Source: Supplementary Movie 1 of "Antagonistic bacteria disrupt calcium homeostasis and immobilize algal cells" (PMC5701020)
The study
The authors co-culture the green alga Chlamydomonas reinhardtii, a single-celled swimmer with two flagella, with soil and freshwater bacteria, and ask how the bacteria and the compounds they secrete affect the algae.

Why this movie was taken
To view the live interaction of wild-type C. reinhardtii with the bacterium Pseudomonas protegens Pf-5. 20 µl of algae in TAP medium (grown to 3–4 million cells per ml) were placed on a glass slide under a coverslip; 10 µl of an overnight bacterial culture in LB medium were introduced from one corner of the coverslip, 19 s into the recording according to the text. Which corner relative to the field of view is not stated. Single panel, light microscope at ×400 magnification; no stain or fluorescent reporter is mentioned, so colours report no marker. The algae are usually oval. A clock at lower left (mm:ss) runs from 00:00 to 04:07 over 332 frames. No scale bar is visible.

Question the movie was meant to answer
How do the algae and the bacteria behave, separately and relative to each other, before and in the minutes after the bacteria are added?

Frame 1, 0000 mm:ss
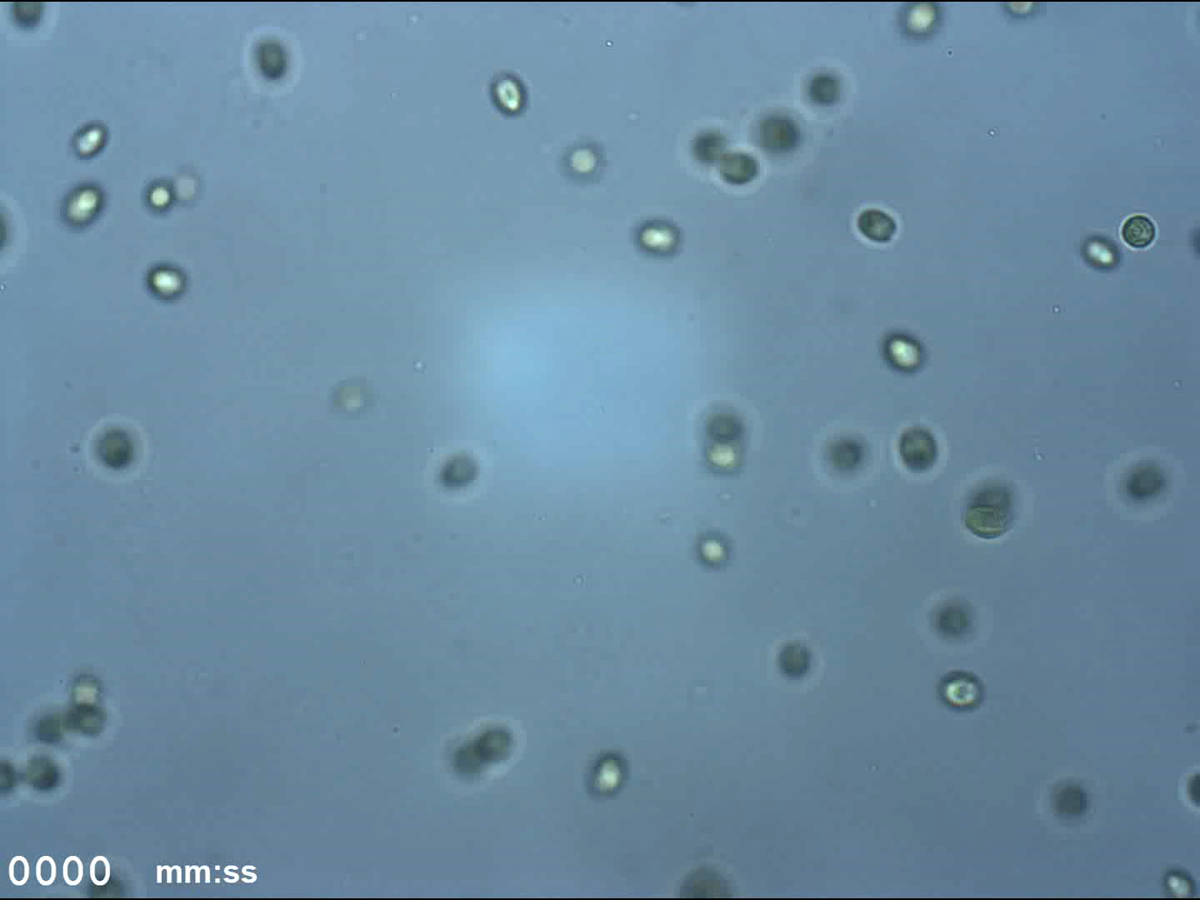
Chlamydomonas reinhardtii is a single-celled green alga whose cup-shaped chloroplast fills much of its body. From earlier work, its two anterior flagella beat in a breaststroke at roughly 50 Hz and pull it along at about 100 µm/s, while calcium entering the cell or flagella can change the stroke or trigger flagellar shedding. TAP medium supplies acetate, so these algae can grow on both light and organic carbon. Pseudomonas protegens is a much smaller, flagellated rod that swims, can follow chemical gradients and secretes bioactive metabolites. The experiment asks whether algal swimming and shape change once the bacteria and their secretions arrive, and whether the bacteria gather around the algae.

At this moment the algae are still alone, before the bacteria are added. A few dozen oval to round cells lie scattered through the depth of the liquid; their dark or bright centres mostly reflect height relative to focus, not health. Several touch or overlap, which may be cells at different depths or recently divided sisters. No bacterial swarm surrounds any alga, and the few tiny specks cannot be identified. Flagella are not resolved, and a single frame cannot show which cells are swimming, so the next frames must establish baseline motility.

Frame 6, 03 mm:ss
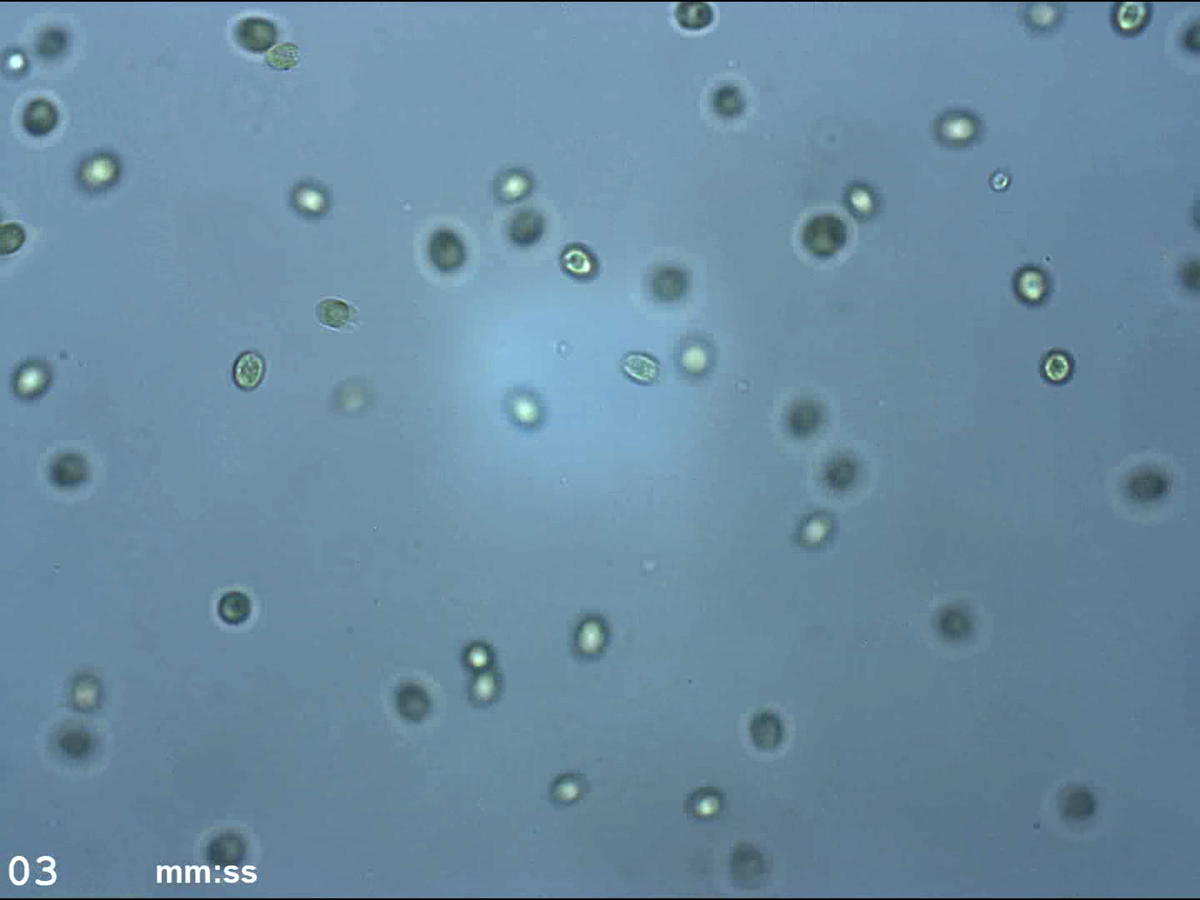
Most of the algae are swimming vigorously, which sets the motile baseline before bacteria are added. Within about 3 s nearly the whole population has rearranged. A handful of cells hold their places, so bulk flow cannot explain the movement and the displaced cells must be propelling themselves, presumably by flagellar beating, although the flagella are still not clearly resolved. Swimmers also cross focus as they change depth, and those in focus are oval, with the chloroplast visible inside.

The first frame's trio and the pair near the lower edge have come apart, so they were mostly chance overlaps of cells passing at different depths rather than attached sisters. The few cells that stay put, including a faint one left of centre and several on the right, are probably stuck to the glass; in other work Chlamydomonas adheres by its flagella. They could instead lack working flagella. Any later arrest must exceed this small non-moving fraction.

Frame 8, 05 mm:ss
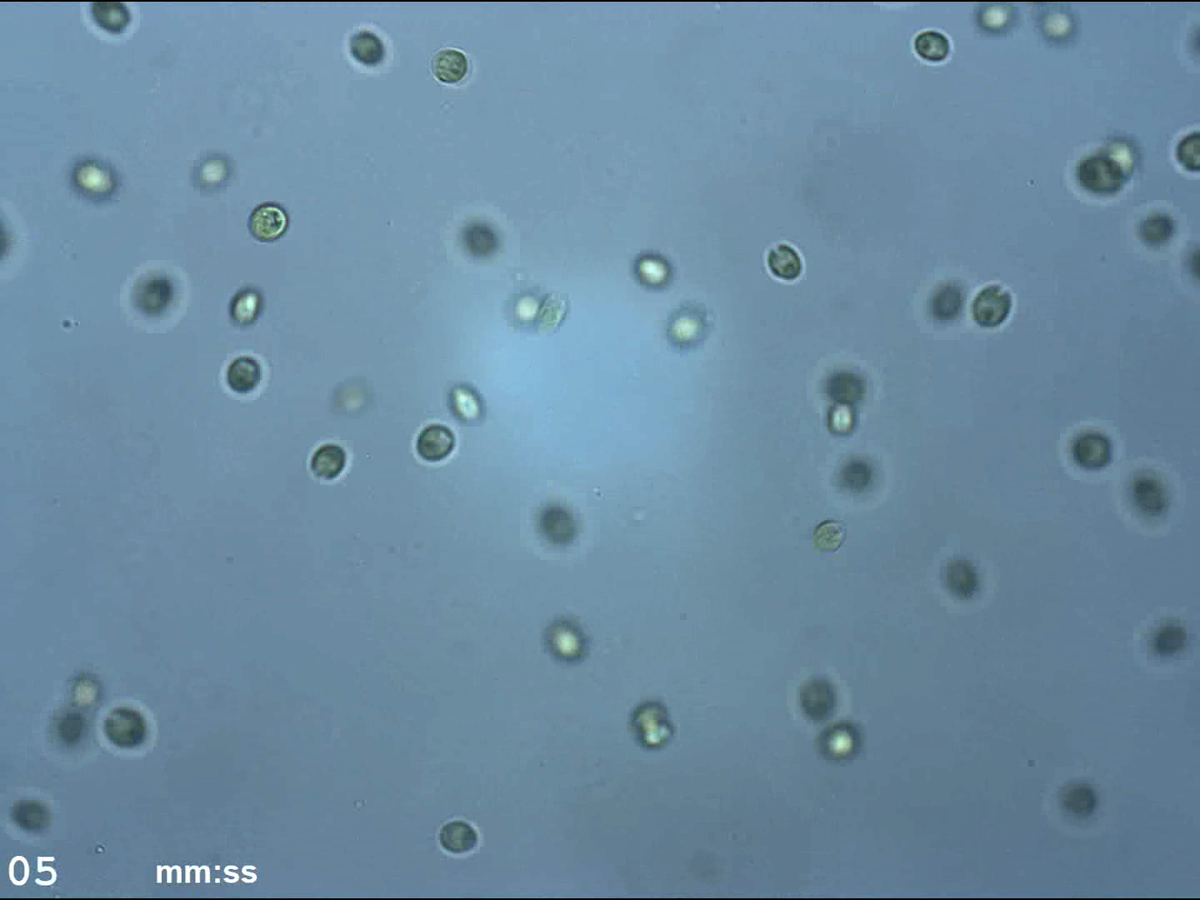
The algae are still in their motile baseline: within about 2 s most cells have again moved to new positions in different directions, while a few remain nearly fixed. This supports independent swimming rather than a shared current, although net displacements this far apart cannot give reliable speeds.

The non-movers are not all inert. The faint alga left of centre holds its place, but a blurred one near the right edge appears to swing its long axis while barely shifting. Such a turn is faster than rotational diffusion should allow for a cell this size, so it is probably driven by flagella, perhaps while the cell is loosely held to the glass.

Several in-focus swimmers show a pale notch at one end, probably the open mouth of the cup-shaped chloroplast. Round outlines beside ovals are expected as swimmers tilt toward or away from the viewer, so roundness alone does not indicate stress. No bacterial crowd surrounds any alga.

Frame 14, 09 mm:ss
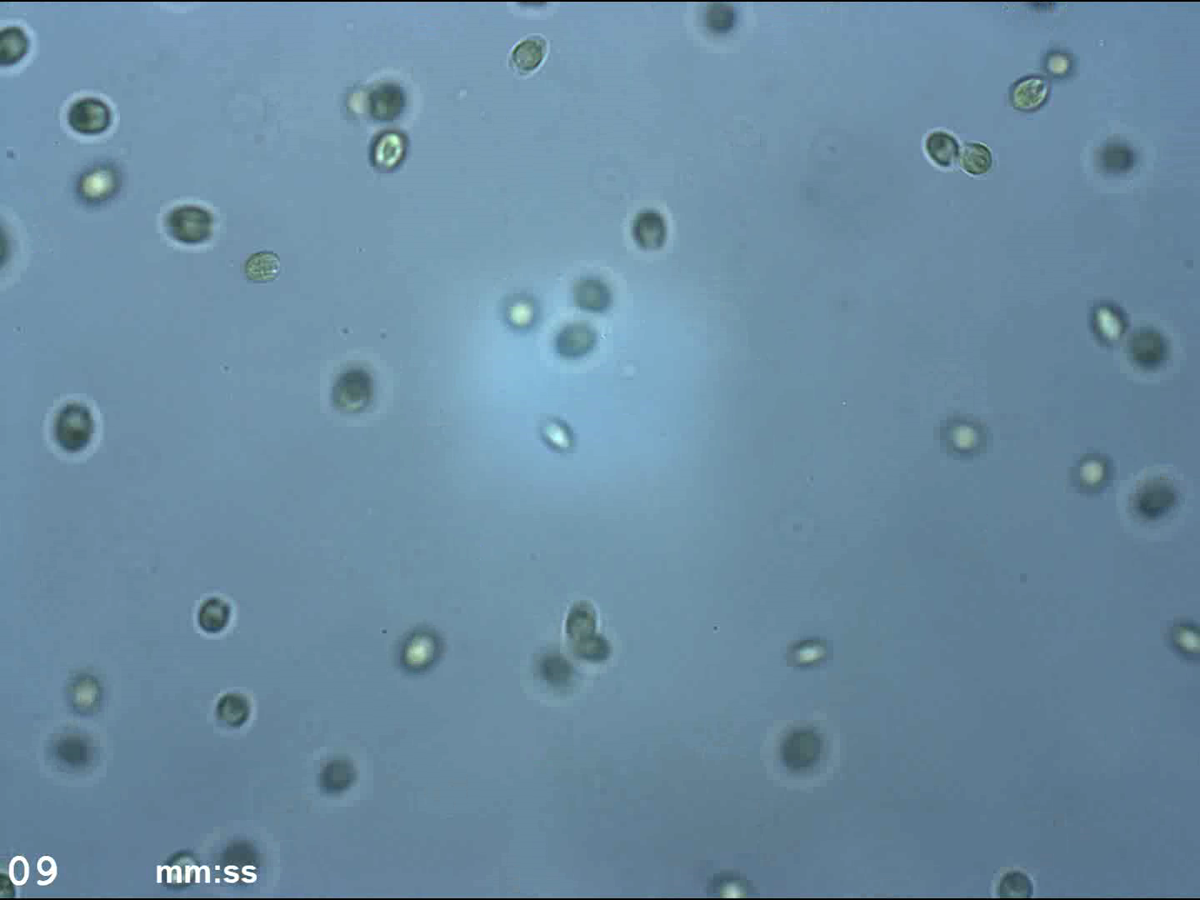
The algae keep swimming freely, still before the bacteria are due, and each cell's path stays independent of its neighbours'. Contacts are brief: the touching pair at upper right and the trio below centre have formed within the last second or so, so they look like chance encounters or overlaps in depth, not adhesion or division.

Cells holding their place probably do so by several kinds of attachment. The alga at upper left and two at lower left stay put throughout. The blurred alga near the right edge keeps re-orienting its long axis without travelling, which strengthens the idea of a tethered cell with working flagella. By contrast, a blurred alga at lower right holds its place from the start to about 8 s, stirs slightly, and has left by 9 s; weak flagellar adhesion that releases would explain this, as would swimming mostly in depth. A pause of several seconds is therefore part of normal behaviour, and a real response would need longer arrest across many cells.

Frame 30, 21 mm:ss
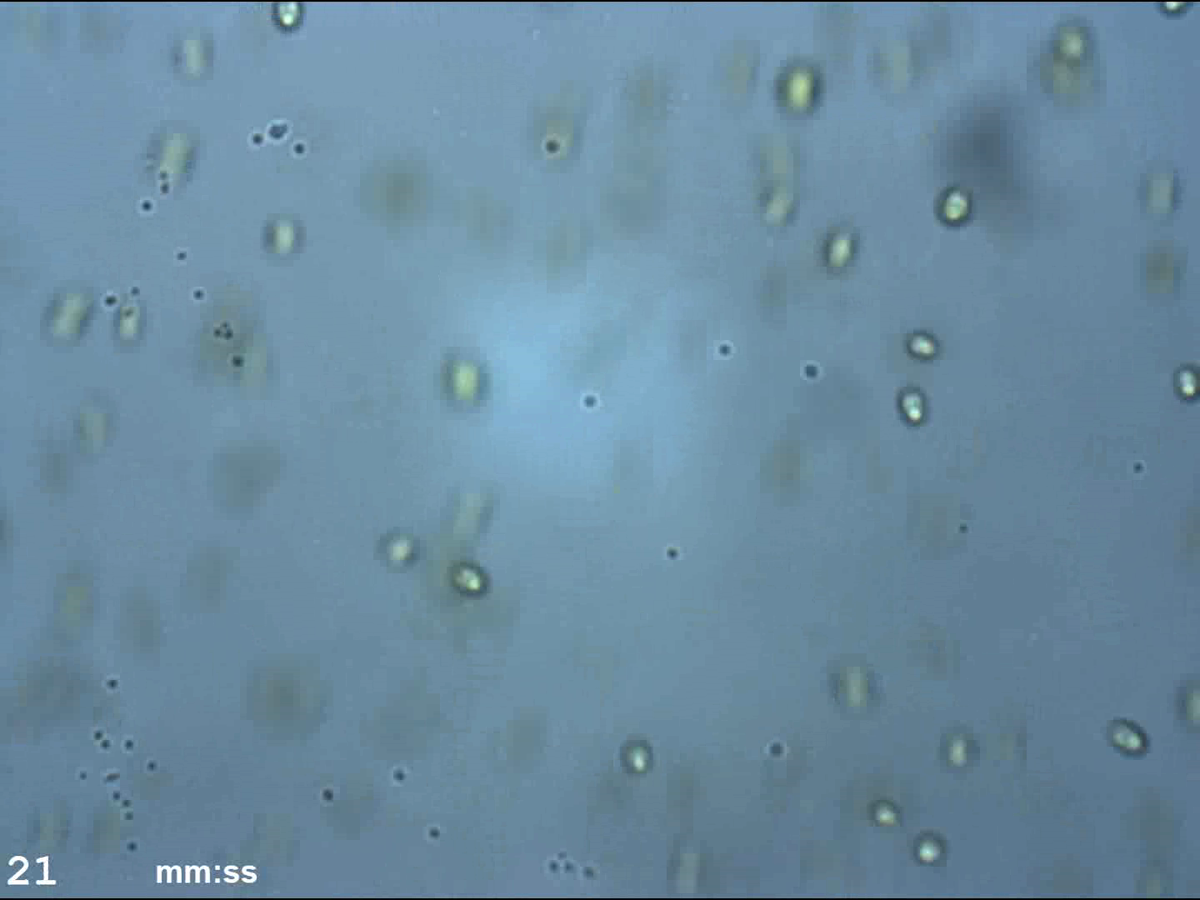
The algae swam normally until the bacterial drop went in, and are now being carried by the liquid it displaced. Up to 18 s their positions kept reshuffling while the same attached cells, including two at lower left, the faint one left of centre and the one near the right edge, held their places. At 19 s, matching the stated addition, the whole scene changed within about a second and those cells were lost from view, washed off or moved out of field or focus.

By 21 s many algae are smeared along one shared axis, as passive transport would do and independent swimming would not. Smearing varies between cells, probably because flow is slower near the glass. The extra volume has probably lifted the coverslip, moving many algae out of focus.

The new dark dots stay sharp beside streaked algae, so they are more likely deposits on the glass than swimming *P. protegens*, although bacterial clumps remain possible. Neither algal arrest nor bacterial gathering can be judged until the flow settles.

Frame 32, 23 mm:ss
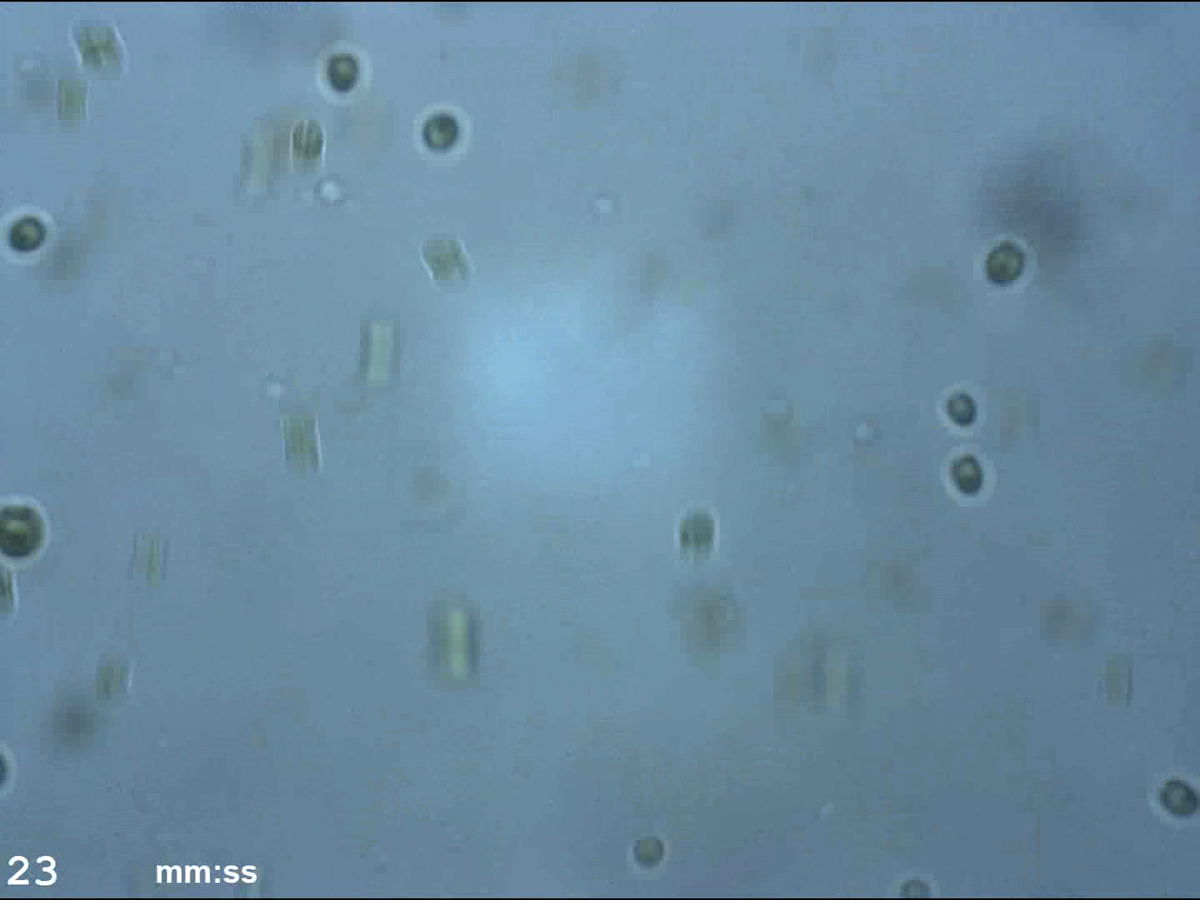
The algae now divide into two groups: free cells swept along by the liquid and a minority holding on to the glass. At 23 s, free algae are still drawn out along one shared axis, more strongly than before. Swimming left no such streaks before the addition, so the current outruns their own propulsion and hides whether their flagella still beat.

Several sharp, unstreaked algae, including the close pair at right and the cell above it, keep their spacing as they shift together with the dots. They are therefore probably stuck to one glass surface that is itself moving, perhaps as the coverslip adjusts to the extra liquid. Their dark, haloed look reflects a change of focus, not a change in the chloroplast or a rounding response.

The dots keep a rigid pattern while turning from dark to pale, which strengthens the case for surface deposits over swimming *P. protegens*. No bacterial gathering is visible, and these held cells, possibly stuck beforehand, do not show bacterially induced arrest.

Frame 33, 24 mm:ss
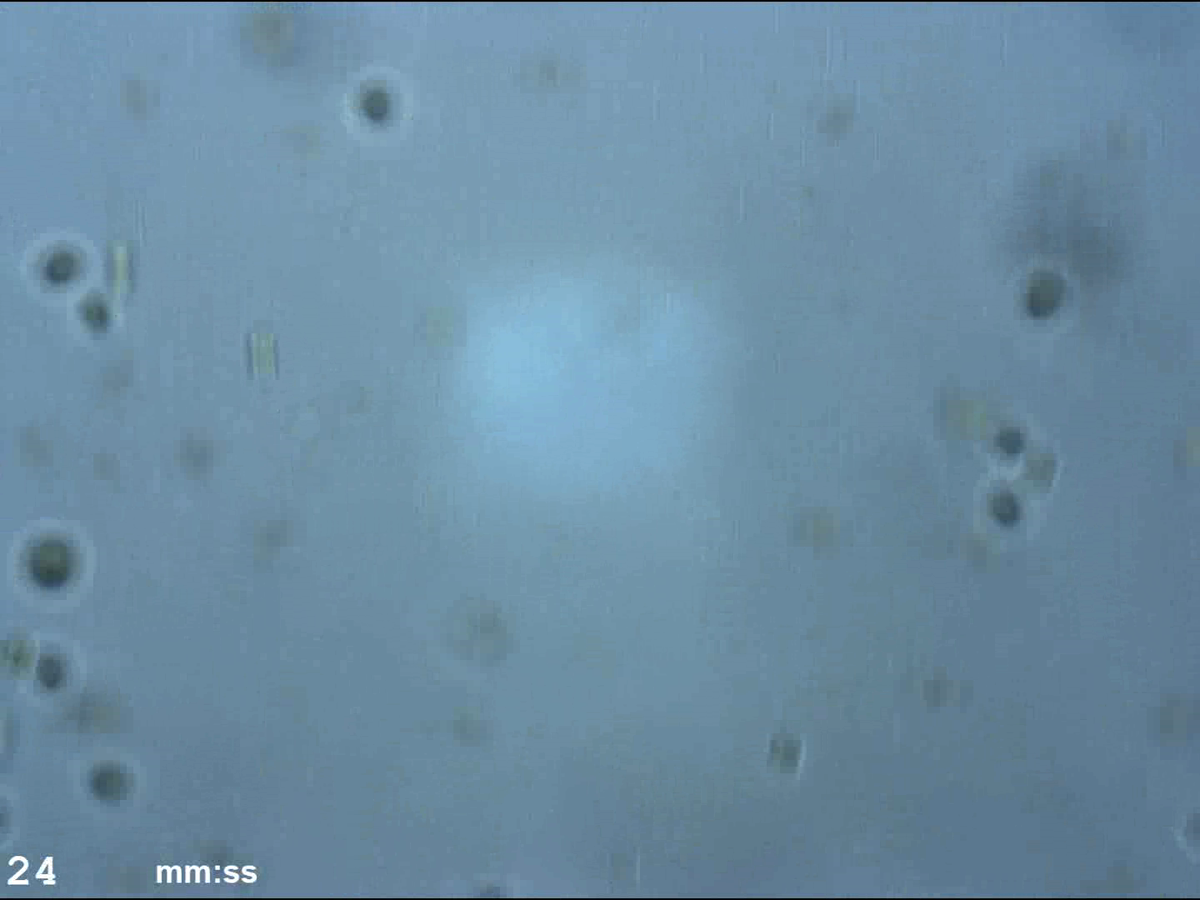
The algae are still governed by the liquid disturbance, with attached cells and free cells continuing to behave differently. Over this second, two held cells at left, one at top left and the group at right have shifted by similar amounts in nearly the same direction. This supports cells held to one moving glass surface, not coordinated swimming. Not every compact cell is held: the alga just right of the top-left held cell has gone from its expected place, so it was either free or has detached.

Within the close pair at right, the upper alga has shifted slightly relative to its partner, which could be pivoting on a loose hold. Paler algae beside the pair could simply be passing at another depth.

Fewer algae are streaked, but a few still are, so the flow may be easing, or free cells may have left focus. The held cells' softer outlines and wider halos, and the loss of the small dots, fit further focus drift. Neither bacterial gathering nor loss of algal motility can be inferred yet.

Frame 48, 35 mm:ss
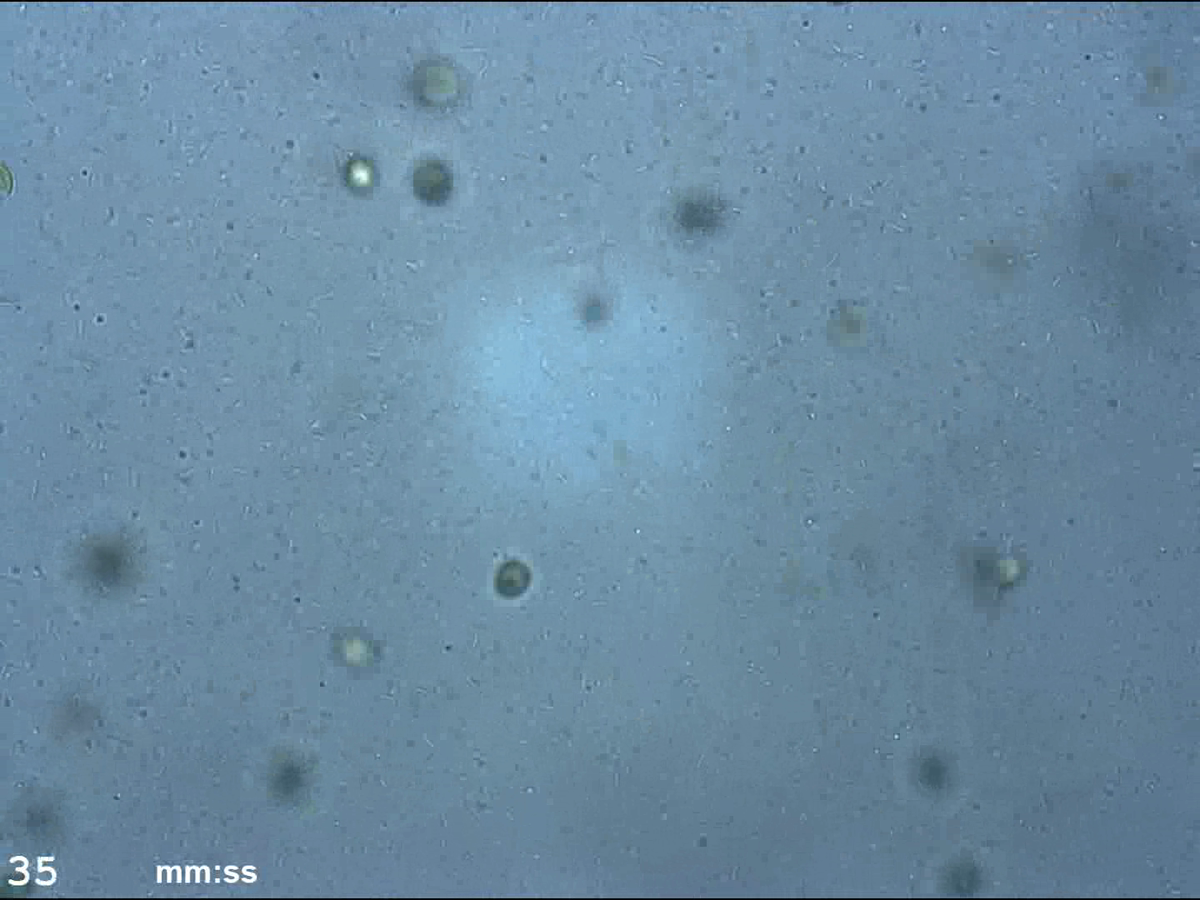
*Pseudomonas protegens* has now reached the algae. Fine streaks along the flow direction at 24 to 25 s are probably the first rods being carried in, and by 26 s single rods in varied orientations fill the liquid. They are spread fairly evenly, with no crowd around any alga. Frames this far apart cannot separate bacterial swimming from Brownian motion.

The flow has eased but not stopped, and the algae now fall into three groups. The large blurred alga at lower left shifts slightly, then holds from about 29 s, so its glass surface has probably settled. Several dark, out-of-focus algae drift the same way from 29 to 35 s at unequal speeds, as in a weak current that varies with depth; independent swimmers would not share a heading. Other algae, often in focus, appear and vanish within 1–3 s, so they are probably still swimming.

The drifters have apparently stopped propelling themselves. Early bacterial action is possible, but so are flow shock, the LB medium, or previously stuck, immotile cells washed loose. Algal outlines remain oval to round.

